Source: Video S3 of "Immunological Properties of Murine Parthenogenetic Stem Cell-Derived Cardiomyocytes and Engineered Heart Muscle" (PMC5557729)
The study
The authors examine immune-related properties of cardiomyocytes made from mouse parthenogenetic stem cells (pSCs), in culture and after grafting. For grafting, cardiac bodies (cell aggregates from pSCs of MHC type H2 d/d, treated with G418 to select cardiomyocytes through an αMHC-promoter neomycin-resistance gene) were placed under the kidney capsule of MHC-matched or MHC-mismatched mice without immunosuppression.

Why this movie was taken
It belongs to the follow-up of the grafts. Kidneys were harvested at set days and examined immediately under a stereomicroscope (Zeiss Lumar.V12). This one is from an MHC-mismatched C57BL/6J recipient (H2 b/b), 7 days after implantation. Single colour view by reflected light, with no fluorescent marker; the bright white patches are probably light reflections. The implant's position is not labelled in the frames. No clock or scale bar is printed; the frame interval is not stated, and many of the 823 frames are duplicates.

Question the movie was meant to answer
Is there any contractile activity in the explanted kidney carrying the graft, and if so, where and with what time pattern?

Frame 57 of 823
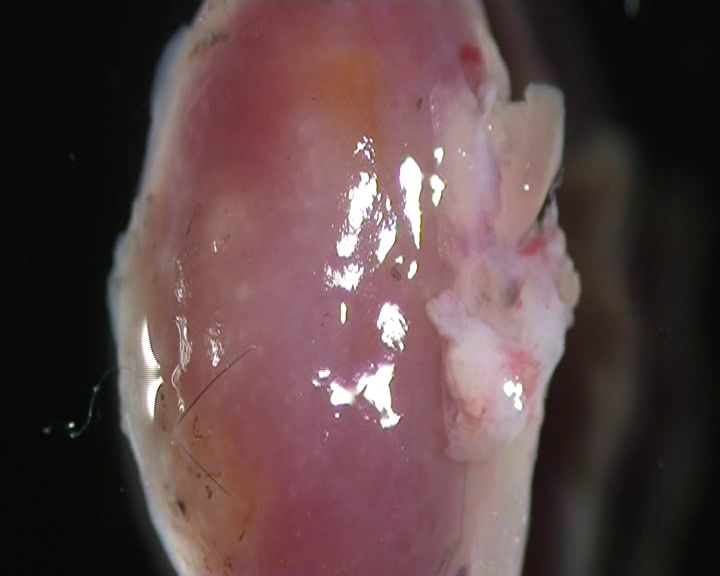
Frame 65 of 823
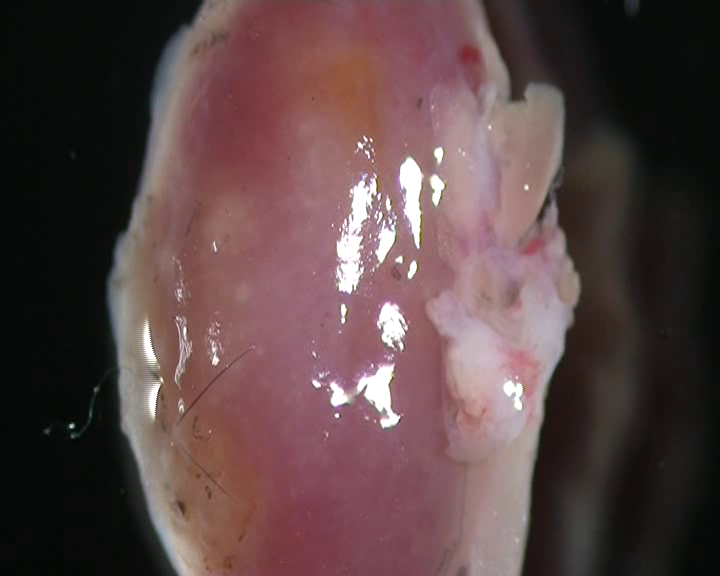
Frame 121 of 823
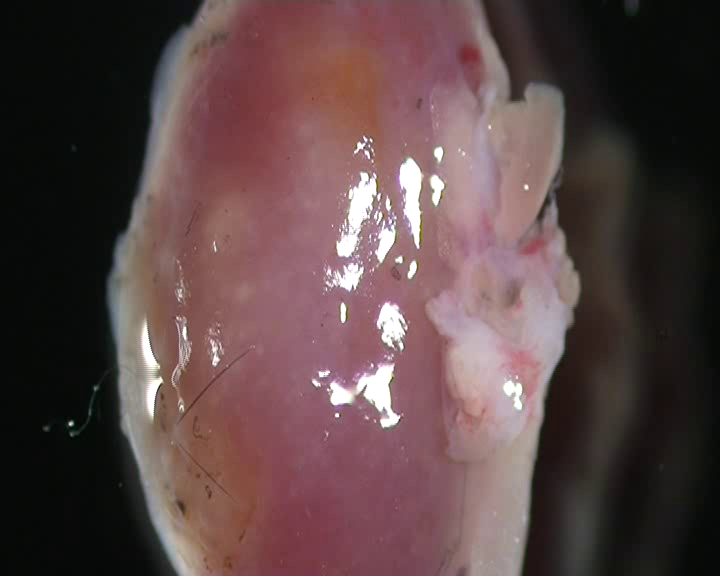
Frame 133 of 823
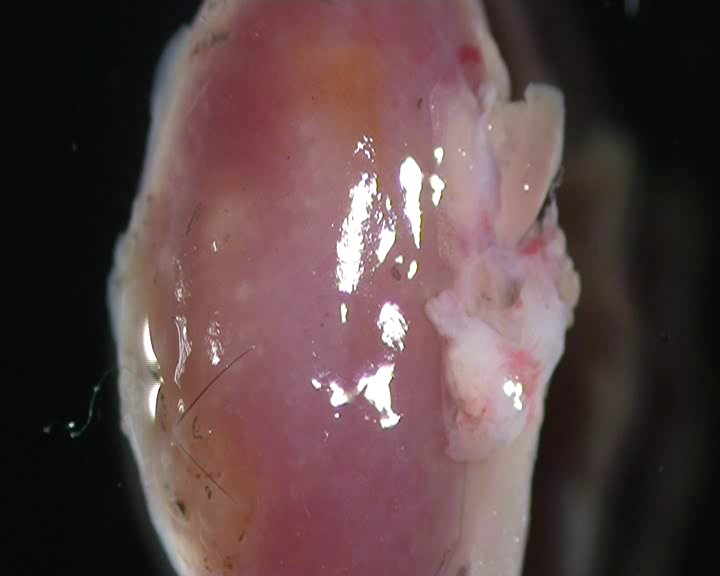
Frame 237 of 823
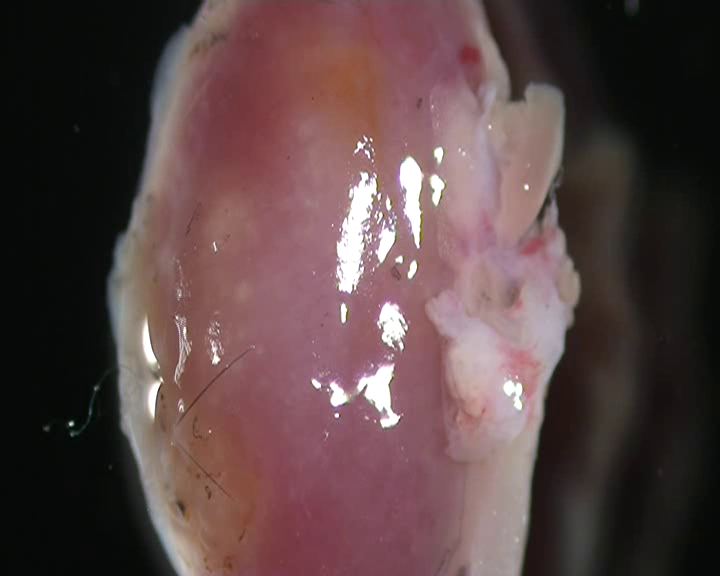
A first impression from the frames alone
The preceding marginal interval, not mid-cortex recovery time, best predicts whether a marginal twitch is followed by a mid-cortex pull. Seen: marginal twitches that led a mid-cortex pull (51, 203, 355, 509, 589, 637, 791) came 42, 38, 46, 44, 42, 48 and 42 frames after the previous marginal twitch. The solitary ones (89, 165, 241, 309, 395, 465, 547, 677, 749) came after 38, 40, 38, 34, 40, 36, 38, 40 and 36 frames. The means are about 43 and 38, and only 203 breaks the split. Time since the last mid-cortex pull does not explain this. The twitch at 637 succeeded 40 frames after the pull at 597, while those at 165, 309, 465 and 749 failed 40-42 frames after a pull. This extends, and partly corrects, the summary's account of the 597-645 pair: plain refractoriness of the mid-cortex muscle is not enough. Established: weak links between excitable cells can fail at short intervals. Inference: the limiting recovery lies in the link or on the marginal side. Alternatively, a longer pause makes a stronger marginal twitch that triggers the mid-cortex by stretch. Limits: groups differ by about one distinct frame at the boundary, and the split was found after the fact.

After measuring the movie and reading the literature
Two beating graft spots influence each other
In one beating heart-cell graft on a mouse kidney, an edge twitch is more often followed by a central pull after a longer pause, but time since the last central pull predicts this equally well, and in 4 of 11 pulls the centre moves first and the edge then twitches early and in reversed order, so the two spots probably act on each other.

No pacing, voltage recording or block was possible, so mechanism is untested, and all counts come from one graft.

The graft-bearing kidney has two local beating sites. One near the lateral margin twitches about every 39 file frames; one in mid-cortex, inside the implant oval of Figure 5B, pulls about half as often. The hilum barely moves.

The first reader's timings hold. Seven of eleven pulls follow a margin twitch by a nearly fixed 7.3 frames. The margin interval before conducted twitches averages 43.4 frames, against 37.9 before solitary ones: AUC 0.92, right in 15 of 16, and stable to onset definition and scoring jitter.

The contrast drawn from it fails. Time since the last pull also gets 15 of 16 right (AUC 0.95), and the two predictors cannot be ranked. Their exceptions differ: 203 had a short interval but long rest; 637 had short rest but the longest interval. Using both improves held-out likelihood but not held-out accuracy. That fixed refractoriness is insufficient therefore rests on one twitch, in a stretch of slight vibration.

The finding also omits four pulls that begin without a recent margin twitch. The margin twitch that comes next is early: three of these four intervals are shorter than all sixteen others. Its internal order is reversed, too. The upper margin leads in 13 of 13 conducted or solitary twitches measured but lags in 4 of 4 mid-first ones, and adding a pull image to solitary beats reversed none of 18. The mid-cortex is thus not simply a follower. Against this, two of the four lags are only 2.2 frames, which could be fusion, and one reversal is within error.

The best reading is two regions influencing each other in both directions, as in modulated parasystole. Whether the link is electrical or by stretch is unknown: total twitch strength was not greater before pulls, though the upper highlight was. Two results count against a complete account. Solitary twitches do not delay the next pull consistently, and a recovery-only simulation failed to produce the interval split, which leaves a genuine interval effect open. Margin intervals did not simply track time since the last pull.

The source paper reports only that grafts beat; its day-7 supplementary panels show CD3 staining, not timing. The nearest paper opened, PMC12900431, shows phase resetting and 2:1 locking of stem-cell heart spheroids. What is left as new is a two-way, two-site rhythm in one kidney-capsule graft, with no usable repeat in the other movies.

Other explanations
1. Interval-dependent failure in the link or margin (the finding), about 20% as the main cause. For: 637 succeeded at 39.9 frames of recovery while 3 twitches failed at 41.8-44.3; the toy result. Against: the contrast rests on 1 of 16 twitches; 203 conducted at 38.3 while 4 failed at 39.0-40.0; it does not account for the 4 mid-first pulls.
2. Fixed mid-cortex refractoriness alone, about 10%. For: AUC 0.95. Against: the same 637 comparison and the toy. Slight vibration from about frame 591 (hilum frame-to-frame 0.05 px against 0.008 before) could have helped that beat; untested.
3. A longer pause makes a stronger twitch that triggers by stretch: cannot tell. Against: total margin amplitude is not larger in conducted beats (1.01-1.27 against 1.00-1.26). For: upper highlight larger (1.46-1.55 against 1.09-1.40) and AUC 0.81 at 2 frames after onset; lower margin 0.52.
4. Camera or compression artefact: unlikely. The 12-frame compression rhythm does not match the events, and typical hilum shift is about 0.05 px through most of the clip.

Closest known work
Nearest: PMC12900431 (opened by passages): phase resetting of hiPSC-cardiomyocyte spheroids and a modulated-parasystole model with conduction delay, refractory period and locking ratios including 2:1. Same: timing depends on phase between two pacemakers. Differs: spheroids driven by light and patient ECGs, with ectopic beats assumed not to reset the sinus rhythm; left as new here is apparent two-way influence between two spots of one kidney-capsule graft.
PMC8313529 (opened by passages): pairs of cardiac spheroids synchronise through a shared surface, with irregular phases; same two aggregates and possible mechanical link, but in vitro and without an interval rule.
PMC4452796 (opened by passages): interacting pacemaker sites in rat monolayers; no conducted-versus-solitary analysis.
PMC11358004 (not opened, title and opening only): graft heterogeneity and arrhythmia.
Nothing in my searches describes a two-site rhythm in a kidney-capsule graft; older modulated-parasystole work outside this library was not searched.

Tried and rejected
- Margin edge highlight (x138-166): too noisy.
- Return map of margin intervals: no overall correlation, rho 0.02.
- Margin intervals lengthening with time since last pull: rho 0.25, p=0.37, so the idea that interval is only a readout of recovery is not shown. Interval and recovery themselves correlate weakly (rho 0.45, p=0.08).
- Recovery-only toy model: did not reproduce the split.
- A mid-cortex signal before margin onset as common driver: no clear difference at 8 to 2 frames before (AUC 0.48-0.60).
- Contamination of margin order by the pull: 0 of 18 synthetic beats reversed.
- Beat detection in Video 2: no reliable rhythm.

